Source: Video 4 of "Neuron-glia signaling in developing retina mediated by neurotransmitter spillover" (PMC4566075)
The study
The authors combine two-photon imaging of calcium or glutamate sensors with recordings from retinal ganglion cells in isolated, whole-mount mouse retinas before eye opening, a period when the retina is spontaneously active (retinal waves). They ask whether and how Müller glial cells respond to transmitter released by neurons.

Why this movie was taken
It monitors glutamate at neuronal membranes, as a counterpart to recordings with the sensor on Müller cells. Postnatal day 11 wild-type (C57BL/6J) retina; the glutamate sensor iGluSnFR (green, brighter when more glutamate reaches the membrane) is expressed in ganglion and amacrine cells by AAV under the synapsin promoter. According to the text, imaging is in the inner plexiform layer. Two panels, labelled in the frames: left CONTROL, right DL-TBOA (25 µM, a blocker of glutamate uptake). No stimulus is described; activity is spontaneous. Frames were acquired at 0.74 or 1.7 Hz (which one is not stated for this movie); no clock is printed and playback speed is unknown. Scale bar 10 µm.

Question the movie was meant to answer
Does glutamate at neuronal membranes change over time during spontaneous activity, where in the field and how often, and does this look different when uptake is blocked?

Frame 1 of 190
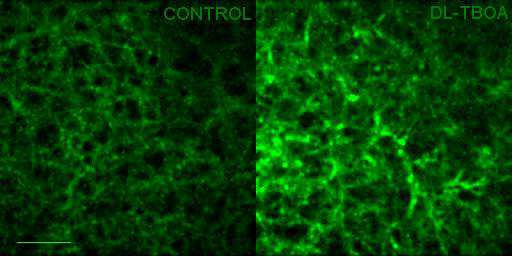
At this age, a few days before eye opening, bipolar cells in the mouse retina release glutamate onto ganglion and amacrine cell dendrites in the inner plexiform layer, and other work shows that this release drives the spontaneous waves (PMC4861735). Transporters on neurons and on the Müller glia that span the layer, where GLAST dominates, normally remove the transmitter, limiting how far it spreads. Here iGluSnFR sits on the neurons' membranes, so it reports the glutamate reaching them. DL-TBOA tests how much uptake shapes that signal, although at 25 µM other authors expect it to spare much of GLAST and act more on neuronal transporters (PMC8806189).

In control, the labelled neurites form a fine, fairly evenly dim mesh with no local hot spot, consistent with low glutamate between release events. The dark gaps, mostly 2–4 µm across, are too small for most cell bodies and are probably unlabelled profiles such as bipolar terminals or Müller processes. Under DL-TBOA, the sensor is brighter, with thick dendrite-like segments and a particularly bright patch of neuropil at one edge. That could be raised ambient glutamate or a wave already under way. The two meshworks share part of their layout with an offset of about 3 µm, so this is probably one field seen at two depths, and depth may add to the difference. Changes over time within each panel will separate these.

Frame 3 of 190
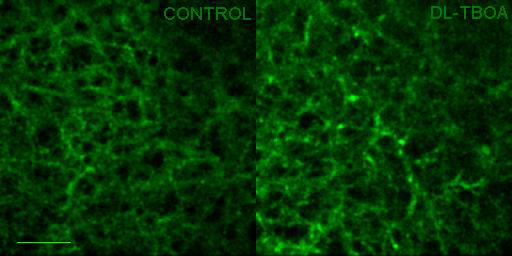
Glutamate is falling at ganglion and amacrine cell membranes under DL-TBOA, so much of the brightness in the first frame was probably the end of a release event rather than steady ambient glutamate or strong expression. iGluSnFR loses about 30% of its mean signal over two successive frames, across most of the field. The drop is largest in the bright neuropil patch at the edge, while the same neurites stay in place, which argues against a focus shift. Early bleaching could contribute but would not readily explain so local a loss.

Dendrite-like segments and a few puncta that remain bright probably carry more sensor. If each movie frame is one acquired frame, the decline takes about 1–3 s at most. Neighbouring frames appear blended, so the true fall may be faster, and this decline alone does not show that clearance is slow.

In control, the mesh brightens slightly and one short process stands out more. This could be a little glutamate or a small focus change; no clear event is established.

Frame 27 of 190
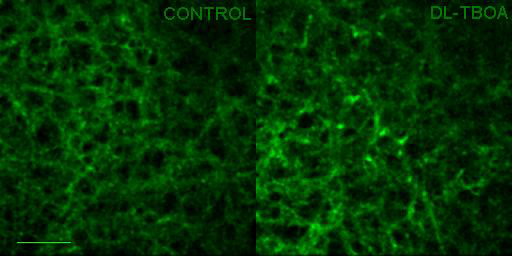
The control retina now shows its first clear glutamate transient. At frames 18–20, iGluSnFR brightens on ganglion and amacrine cell neurites across a patch about 30 µm wide, by roughly half or more over its resting level, with a weaker gain (mostly 5–25%) across the rest of the field, and is nearly back to its starting level at frame 21. The same mesh and dark profiles stay in place, so this is probably glutamate release rather than movement. Many neurites light up together, suggesting coordinated release from many bipolar terminals, perhaps as a wave passes. At one acquired frame per movie frame, the fall takes no more than about 1.2 or 2.7 s, depending on the acquisition rate, and blending of neighbouring frames makes even that an upper limit.

Under DL-TBOA, bipolar terminals probably release glutamate twice, weakly and locally. iGluSnFR rises around frame 11 in the edge and central neuropil, by up to about a quarter, and again around frames 20–22, mainly in the central neuropil. Both rises fade, and by frame 26 the signal is slightly below its level before the first, so glutamate does not stay raised and repeated small releases account for the uneven brightness in between.

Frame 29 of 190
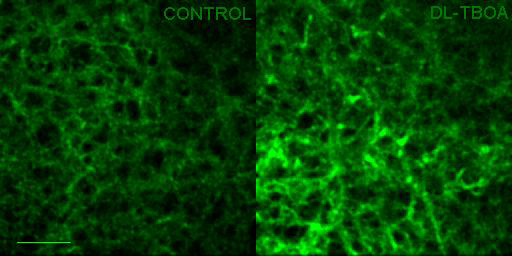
Bipolar cells are probably releasing a strong, wide burst of glutamate under DL-TBOA. iGluSnFR on ganglion and amacrine cell neurites brightens sharply in the lower half of the field at frame 28, from the edge neuropil to the far side, and the upper half joins at frame 29. Dendrites and dark profiles hold their places, so a focus change is unlikely. The border between the halves is straight, about 4 µm wide and crosses the whole field. Each image is built line by line, so this is what a burst starting partway through a scan would give; it need not mean that glutamate spread upward.

A new rise from a low level shows fresh release, not slow clearance. It starts about six frames after the last weak rise, roughly 3.5 or 8 s if each movie frame is one acquired frame. The far side gains less in absolute terms, but its resting signal is also dimmer, so sensor density probably explains part of the edge neuropil's prominence.

Control neurites show no new transient.

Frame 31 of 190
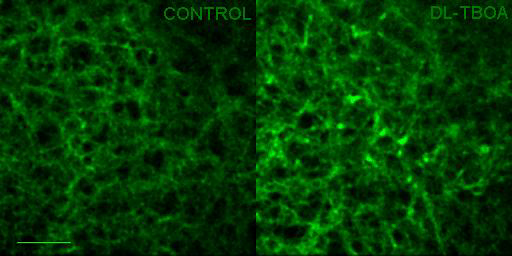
The glutamate burst under DL-TBOA is already ending. iGluSnFR on ganglion and amacrine cell neurites holds through frame 30 and then falls steeply at frame 31 across the lower half of the field, while the upper half, which joined a frame later, is still bright. Dendrites and dark profiles stay in place, so this is a fall in glutamate rather than bleaching or a focus shift. The order of the fall repeats the order of the rise, as expected if one brief burst began partway through a line-by-line scan. The short plateau before the drop fits blending of neighbouring frames and does not show that release was held.

The burst therefore probably occupied only one or two acquired frames, about 0.6–1.2 or 1.4–2.7 s, much like the control transient. Slow clearance is then not the main reason for high signal here. Diffusion, and transporters that 25 µM DL-TBOA leaves working, probably clear the transmitter once bipolar terminals stop.

Control neurites brighten faintly across the mesh, too little and too diffusely to call an event.

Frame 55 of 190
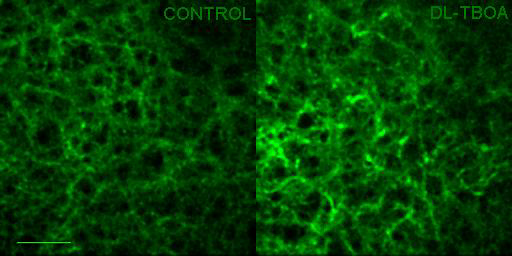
Bipolar terminals under DL-TBOA probably release two more bursts of glutamate, with a slower local build-up between them. iGluSnFR on ganglion and amacrine cell neurites falls to a low at frame 33, then rises across the whole field to a peak at frame 38. The far side leads and gains most, by about 60–90% over its resting level, and the edge neuropil follows about a frame later with 20–25%, so activity probably crosses the field from the far side. Dendrites and dark profiles persist, and the signal is back near its low by frame 41.

From frames 41 to 52 the central and edge neuropil brightens gradually. A curved dendrite appears there and other segments change outline, so focus drift explains at least part of that; weak asynchronous release is possible. A second burst follows at frames 53–55, too abrupt and widespread for drift, with the upper neuropil again one scan behind.

The bursts are 8 and 16 frames apart counting from frame 30, about 5 and 9 s or 11 and 22 s at one acquired frame per movie frame. Control neurites show no clear patch of glutamate, and their small diffuse changes suggest slight drift.

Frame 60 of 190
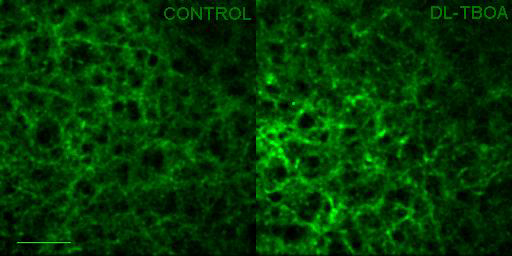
Glutamate from the burst at frames 53–55 is clearing from ganglion and amacrine cell membranes under DL-TBOA. iGluSnFR dims across most of the field over frames 55–57, within about 1.2 or 2.7 s if each movie frame is one acquired frame, and most in the upper neuropil, which joined the burst last. By frames 59–60 the neuropil at one edge has brightened slightly again, while the upper and far regions stay dim.

The main dendrites, including the curved one, stay recognisable during the drop, so glutamate loss is the likelier cause, although some fine neurites on the far side soften and a little focus drift may add to it. The signal falls below its level just before the burst, so part of the slow build-up that preceded it was also reversible and probably included some glutamate. The local rebound is small; it could be fluctuation, or the start of a new event blended into this frame from the next.

Control neurites show no glutamate transient.

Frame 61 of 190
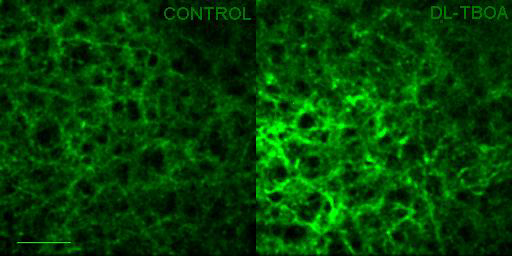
Bipolar terminals probably release another burst of glutamate under DL-TBOA, and the modest local recovery at frames 59–60 now looks like its onset rather than fluctuation. In a single frame interval, about 0.6 or 1.4 s if each movie frame is one acquired frame, iGluSnFR brightens strongly on ganglion and amacrine cell neurites in the edge and central neuropil, and more weakly in absolute terms on dendrites toward the far side. The curved dendrite and the dark profiles keep their shape and position, so focus drift does not explain this rise.

Neurites some 40 µm apart gain signal almost together, which favours many terminals releasing at once, as in a wave, over spread from one site. Weakened uptake could still help glutamate reach membranes between them. The thickest dendrites gain most in absolute terms, but in proportion to their resting signal they gain no more than the finer mesh (about 27% against 30–34%), so they probably just carry more sensor.

Control neurites show no matching transient.

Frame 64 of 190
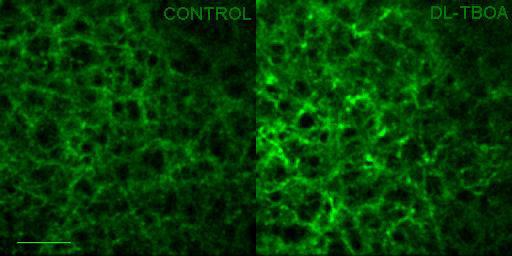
Glutamate under DL-TBOA peaks and then clears across the field. iGluSnFR on ganglion and amacrine cell neurites is brightest at frame 62, eases at frame 63 and drops steeply by frame 64. At the peak the far upper neuropil has about doubled its resting signal while the edge neuropil has gained roughly half, so the usually dim side takes a full part in this burst and its dimness at rest probably reflects less sensor. Dendrites and dark profiles hold position.

The uppermost neuropil peaks about one frame later and stays bright slightly longer than the rest. This is the order a line-by-line scan gives when a brief burst starts partway through an image, and it repeats the order at frames 28–31, so it is not evidence that terminals there were recruited later or that glutamate spread sideways. Glutamatergic waves in other recordings travel at about 150–200 µm/s (PMC4861735) and would cross this 47 µm field within one frame, so a single passing wave fits.

Control neurites show no transient.

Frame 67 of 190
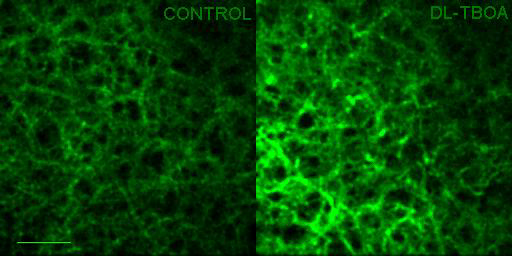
Bipolar terminals probably fire a second burst of glutamate under DL-TBOA only about five frames after the onset of the last one, roughly 3 or 7 s if each movie frame is one acquired frame. iGluSnFR on ganglion and amacrine cell neurites dims further at frame 65, brightens strongly at frame 66 and gains again by frame 67. Dendrites and most dark profiles keep their positions, so this is a real glutamate rise rather than refocusing.

The gain is graded across the field: about 30–60% in the edge neuropil, including its upper part, 40–50% along the lower neuropil, and only about 10–15% in the far upper corner. The active border runs obliquely, so terminals are recruited from the edge side this time, the reverse of the burst at frame 38. In other recordings, each glutamatergic wave contains two to five bursts and waves are separated by about 60 s of silence (PMC4861735), and DL-TBOA raises wave frequency (PMC8806189). This close pair could be two bursts of one wave, with spilled glutamate perhaps re-exciting the network.

Control neurites dim slightly and show no transient.

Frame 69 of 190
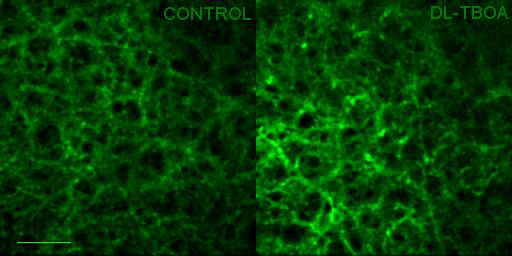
The second burst of the close pair is already ending under DL-TBOA, probably because bipolar terminals have stopped releasing and glutamate is draining from ganglion and amacrine cell membranes. iGluSnFR dims slightly at frame 68, then falls steeply at frame 69, most of all along the edge and lower neuropil, where thick dendrites lose their glow but keep their paths. The far side, which had gained least, hardly changes above and dims clearly below, so the fall follows the graded reach of this burst.

From rise to steep fall takes about three frames, roughly 2 or 4 s if each movie frame is one acquired frame, the same as the control transient. Because neighbouring frames are blended over about three frames, a burst confined to a single scan would look just like this, so the true duration may be shorter in both conditions. Diffusion and residual transport therefore seem able to clear most of each burst, and repeated release still best explains the frequent high signal.

Control neurites show no transient.

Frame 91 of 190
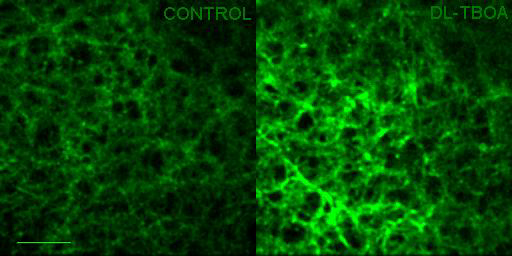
Bipolar terminals under DL-TBOA probably release glutamate weakly and locally a few times, then in a wide burst. iGluSnFR on ganglion and amacrine cell neurites rises slightly around frame 71 in the central neuropil, more clearly at frames 75–77, mainly in the edge neuropil (up to about a quarter), and faintly at frames 84–85 in the central and upper neuropil. After a low at frame 87 it climbs steeply: the lower neuropil brightens at frame 90 and the rest, including the far side, by frame 91, another rise split by the scan. Some dendrites change outline over the interval, so focus drift adds to slower changes, but the final rise is too abrupt and broad to be drift.

Control neurites show a second glutamate transient at frames 86–88. A band about 40 µm long and 9 µm wide gains 30–60%, and the rest of the field gains about 10–20% at the same time; all of it is gone by frame 90. The band's straight border lies along the scan lines, so a brief, field-wide release caught during only part of one scan could give this shape. Release therefore also recurs with uptake intact, but so far less often.

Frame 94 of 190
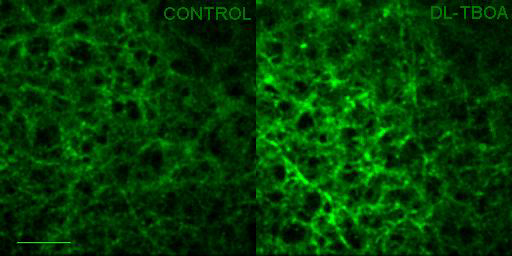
Glutamate from the wide burst under DL-TBOA peaks and is now clearing. In the lower neuropil around the long dendrite, iGluSnFR on ganglion and amacrine cell neurites eases at frame 92 and falls clearly at frame 93. The upper and central neuropil peaks at frame 92 and loses most of its gain by frame 94. The dendrite and dark profiles keep their places, so glutamate is falling rather than focus shifting.

The upper region rose one frame after the lower one and now falls about one frame after it, again the order imposed when a brief burst starts partway through a line-by-line scan. The lag therefore says little about later recruitment or sideways spread. In proportion to its resting signal the far upper neuropil gains most, nearly doubling, against roughly 10–40% in the edge neuropil, so the burst is at least as strong on the dim side. By frame 94 the signal is still somewhat above its pre-burst low, so clearance may be incomplete or weak release may continue.

Control neurites look crisper around some dark profiles, probably from slight focus change; no transient is established.

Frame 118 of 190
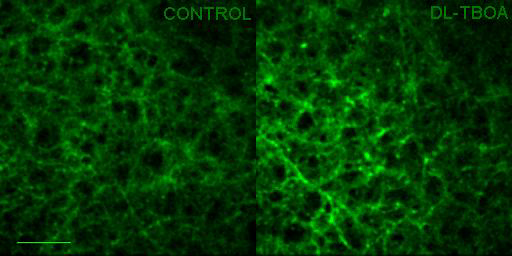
Bipolar terminals under DL-TBOA probably release two clear bursts of glutamate from complementary territories. Starting at frame 96, iGluSnFR brightens on ganglion and amacrine cell neurites at a small focus in the lower central neuropil near the branched end of the long dendrite and widens over three frames to an area about 20 µm across, reaching the far side weakly. Only about six frames after that peak, at frames 103–105, the far side, the lower border and the upper edge neuropil brighten by about 20–50%, while the central neuropil along the long dendrite is largely spared. As this surround falls, the spared patch brightens modestly at frames 106–109. Dendrites and dark profiles hold still, and within the same scan lines some neurites respond and others do not, so scan timing cannot explain the switch; the set of active terminals must vary. Terminals that had just fired may still be recovering, or glutamate may seep in from the surround.

A faint rise follows near frame 116 toward the far side, and the field reaches a low at frame 118. Bleaching may add to that decline.

In control, a patch about 15 µm across begins to brighten at frame 118.

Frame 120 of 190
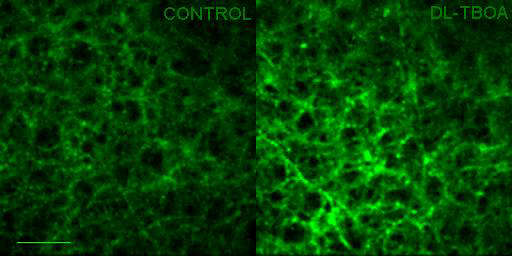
Bipolar terminals under DL-TBOA probably release another glutamate burst, strongest on the far side. Over two successive frames, iGluSnFR brightens on ganglion and amacrine cell neurites by about 55–60% across the far side, by 30–45% around the branched end of the long dendrite and in the central neuropil, and by less than 10% in most of the edge and upper edge neuropil. Far-side processes and dark profiles keep their outlines, so glutamate is rising rather than focus shifting.

The responding area has an oblique border across the field, so this is probably the flank of a wave that reaches only part of it, although scan timing shapes the upper portion. The far side also responded at frames 103–105, so its terminals can fire again within about 15 frames. Its strong response confirms that its neurites carry working sensor and that its low resting signal does not mean little release.

The control retina shows a third, weaker glutamate transient at frame 119: iGluSnFR gains roughly 20–25% in a patch about 15 µm across on one side of the field and is already fading at frame 120.

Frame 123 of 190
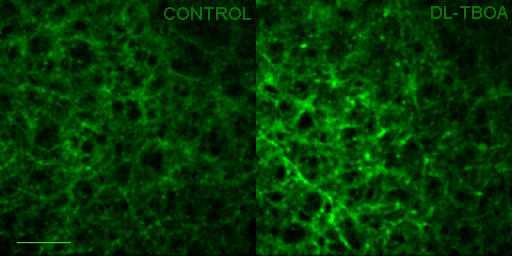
Far-side bipolar terminals have probably stopped releasing under DL-TBOA, and glutamate is clearing from the ganglion and amacrine cell neurites they had just reached. iGluSnFR eases only slightly at frame 121, falls steeply across the far side and central neuropil at frame 122, and dims a little more by frame 123, when every part of the field is back at its level before the burst. Far-side puncta and short processes keep their positions while the mesh around them darkens, so focus drift is an unlikely cause.

The full return shows that clearance is complete within about three frames, roughly 2 or 4 s if each movie frame is one acquired frame, despite the blocker; blending of neighbouring frames makes this an upper limit and accounts for the gentle start of the fall. The edge neuropil and long dendrite stay brighter than the far side, as they were before the burst, so they probably carry more sensor.

The small control transient is also gone by frame 121–122, as quickly as the burst under DL-TBOA.

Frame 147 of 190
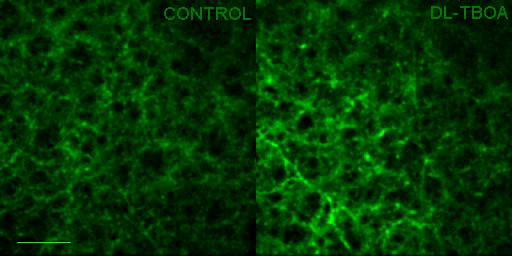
Bipolar terminals under DL-TBOA probably release one modest, local burst of glutamate during an otherwise quiet stretch. After little change through frame 136, iGluSnFR brightens at frames 137–138 on far-side ganglion and amacrine cell neurites, by up to about 40%, and then at frames 139–141 in the central neuropil beside the branched end of the long dendrite, while the far side fades. The signal has gone by about frame 142. The same puncta and dark profiles persist, so this is real glutamate change.

Activity crosses from the far side to the centre over about two frames along the same scan lines, so scan order cannot produce it. Late recruitment of central terminals or local glutamate spread could, and this is slower than the 150–200 µm/s of waves in other recordings (PMC4861735). No other burst occurs between frames 123 and 146. At frame 147 the lower neuropil brightens abruptly across the field's width, which suggests that a new burst is starting there.

Control neurites sharpen and soften, probably with focus, and show no clear transient.

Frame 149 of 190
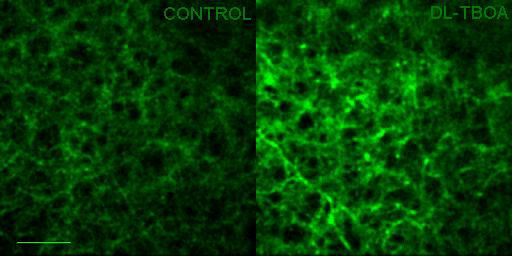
Bipolar terminals under DL-TBOA probably release a wide burst of glutamate, ending the quieter stretch. iGluSnFR on ganglion and amacrine cell neurites, already rising in the lower neuropil at frame 147, brightens across the rest of the field at frame 148 and peaks at frame 149. The upper neuropil gains about 45–70% and the far side 30–70%, while the long dendrite and the neuropil around it gain about 20%. Puncta, short processes and dark profiles keep their outlines throughout, so glutamate is rising rather than focus shifting.

The lower neuropil leads the rest by one frame, as in earlier bursts, which fits a burst that began near the end of one line-by-line scan and was caught from the top in the next. The brightest band ends at a straight border near the top of the field, so release was probably already easing or still building when those lines were scanned. Central and far-side neuropil respond only about ten frames after frame 139, so their terminals recover within roughly 6 or 14 s at one acquired frame per movie frame.

Control neurites dim slightly and show no transient.

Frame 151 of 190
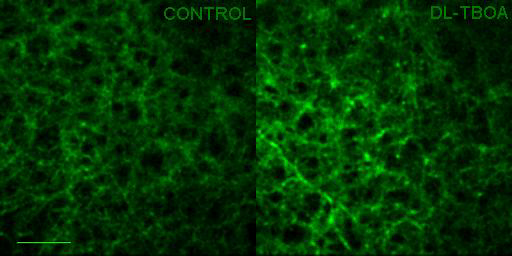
Bipolar terminals across the field have probably stopped releasing under DL-TBOA, and glutamate is clearing from ganglion and amacrine cell membranes. iGluSnFR eases at frame 150, first in the lower neuropil, then falls steeply by frame 151 in the upper, central and far-side neuropil, with a smaller loss around the long dendrite. Almost all of the gain is gone. Puncta, short processes and dark profiles keep their places, so this is glutamate loss rather than drift.

The lower neuropil falls first because it was caught first by the scan, so the whole field probably shares one brief release. The burst again lasts about three blended frames from rise to steep fall, no longer than local bursts or the control transients. A burst this wide would be slow to clear by sideways diffusion alone, so diffusion in depth or working transporters probably matter. Other work suggests that 25 µM DL-TBOA leaves much of the Müller cells' GLAST unblocked (PMC8806189).

Control neurites show no transient.

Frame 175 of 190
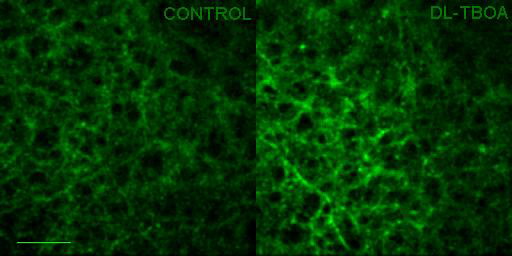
Bipolar terminals under DL-TBOA enter a quiet stretch after the wide burst, with no abrupt glutamate rise anywhere in the field. iGluSnFR on ganglion and amacrine cell neurites returns to its low level at frame 152 and drifts slightly lower to about frame 164. It then recovers gradually, by about 7% up to frame 175, mostly in the central neuropil and around the branched end of the long dendrite. That dendrite and its side branches change outline over the same period, so focus drift could explain much of the gain; weak asynchronous release is possible but not established.

The interval lasts about 14 or 32 s if each movie frame is one acquired frame and is the longest pause under DL-TBOA so far. Such a pause fits waves that come in groups of bursts separated by silence, as in other recordings (PMC4861735). The same thick segments and puncta stay bright throughout, which suggests that sensor density, perhaps with some ambient glutamate, sets much of this baseline.

Control neurites dim slowly and show no transient.

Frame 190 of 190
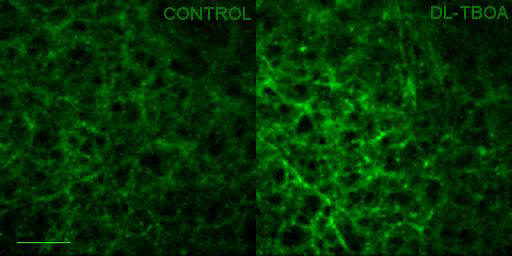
Bipolar terminals under DL-TBOA probably release two overlapping bursts of glutamate, ending the quiet stretch about 30 frames after the last wide burst. iGluSnFR brightens between frames 178 and 180 on ganglion and amacrine cell neurites from the upper and edge neuropil to the far side. As that gain eases, the central and lower neuropil brightens at frames 182–183 while the edge continues to fall, so a second territory is recruited within about three frames. Most of the gain is gone by frame 185, with slower dimming to frame 190, when the signal is near its level before the rise. Main dendrites and dark profiles persist, so this is real glutamate change.

Control neurites show no transient. Across the movie, glutamate rises strongly about twelve times under DL-TBOA and weakly about seven more, against two strong rises and one weak one in control. Individual bursts end as quickly as those in control, so DL-TBOA here appears to act mainly by making release more frequent, probably through network excitation by spilled glutamate. The two panels seem to show the same field at different depths, and both drift, so absolute brightness cannot be compared firmly.

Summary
In the inner plexiform layer before eye opening, bipolar terminals release glutamate onto ganglion and amacrine cell dendrites, and transporters on Müller glia and neurons remove it. iGluSnFR on the neurons' membranes reports the glutamate reaching them. If each movie frame is one acquired frame, the movie spans about 1.9 or 4.3 min.

In control, neuronal glutamate stays mostly low, with two strong transients, at frames 19 and 87, and a weak local one at frame 119. Under DL-TBOA, the movie opens during a decline, probably the end of a release event. Glutamate then rises strongly about twelve times, at frames 30, 38, 54, 62, 67, 92, 98, 104, 120, 149, 180 and 183, and weakly about seven more, at frames 11, 22, 76, 84, 109, 116 and 139. Most bursts rise and fall within about three frames, as in control. Neighbouring frames are blended over about that time, so each burst may last only one or two acquired frames. Substantial clearance therefore continues despite the blocker, and more frequent release, probably through spilled glutamate exciting the network, explains the repeated high signal better than slow clearance. Other work agrees that DL-TBOA raises wave frequency, and suggests that 25 µM spares much of the glial transporter (PMC8806189).

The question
The movie answers most of this. Glutamate at neuronal membranes does change during spontaneous activity. In control it rises three times: over the whole field but mostly in a patch about 30 µm wide (frame 19), over the whole field but mostly in a 40 by 9 µm band (frame 87), and in a 15 µm patch (frame 119). Under DL-TBOA strong rises come 3–29 frames apart and usually involve much of the field. The edge neuropil looks most active in absolute brightness, but in proportion to its resting signal the far side often gains as much or more (frames 30, 38, 62, 92, 120, 149), and edge or lower neuropil leads only at times (frames 11, 67, 76). The two panels probably show the same field, offset by about 3 µm and at different depths. That helps the comparison of frequency, but depth, focus drift and bleaching prevent a firm comparison of amplitude or baseline, and this is one retina.

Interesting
1. Active territories change between bursts under DL-TBOA. At frames 96–99 a central focus lights up; at 103–105 the surround does and the centre is largely spared, then fills modestly by 109. Terminals that have just fired may be recovering. I am confident of the switch, but not of its cause. Imaging calcium in bipolar terminals together with glutamate, over a larger field, would test this.

2. Activity sometimes crosses the field sideways, from the far side at frames 38 and 139, which suggests waves of varying direction. By contrast, the repeated one-frame lag of upper behind lower neuropil (frames 28–31, 62–64, 90–93, 147–149) has straight borders at varying heights and is best explained by line-by-line scanning. Confidence is high for the scan effect and moderate for the crossings. Faster imaging would measure true speed and direction, and blocking ionotropic glutamate receptors would show whether the spread needs network excitation.

3. Bursts end as fast under DL-TBOA as in control, and after frame 120 the whole field is back to its starting level within three frames. Incomplete transporter block or diffusion in depth may clear glutamate; confidence is low to moderate, because frame blending hides faster differences. Raising the TBOA dose and uncaging a fixed amount of glutamate, with neuronal release blocked, would measure clearance directly.

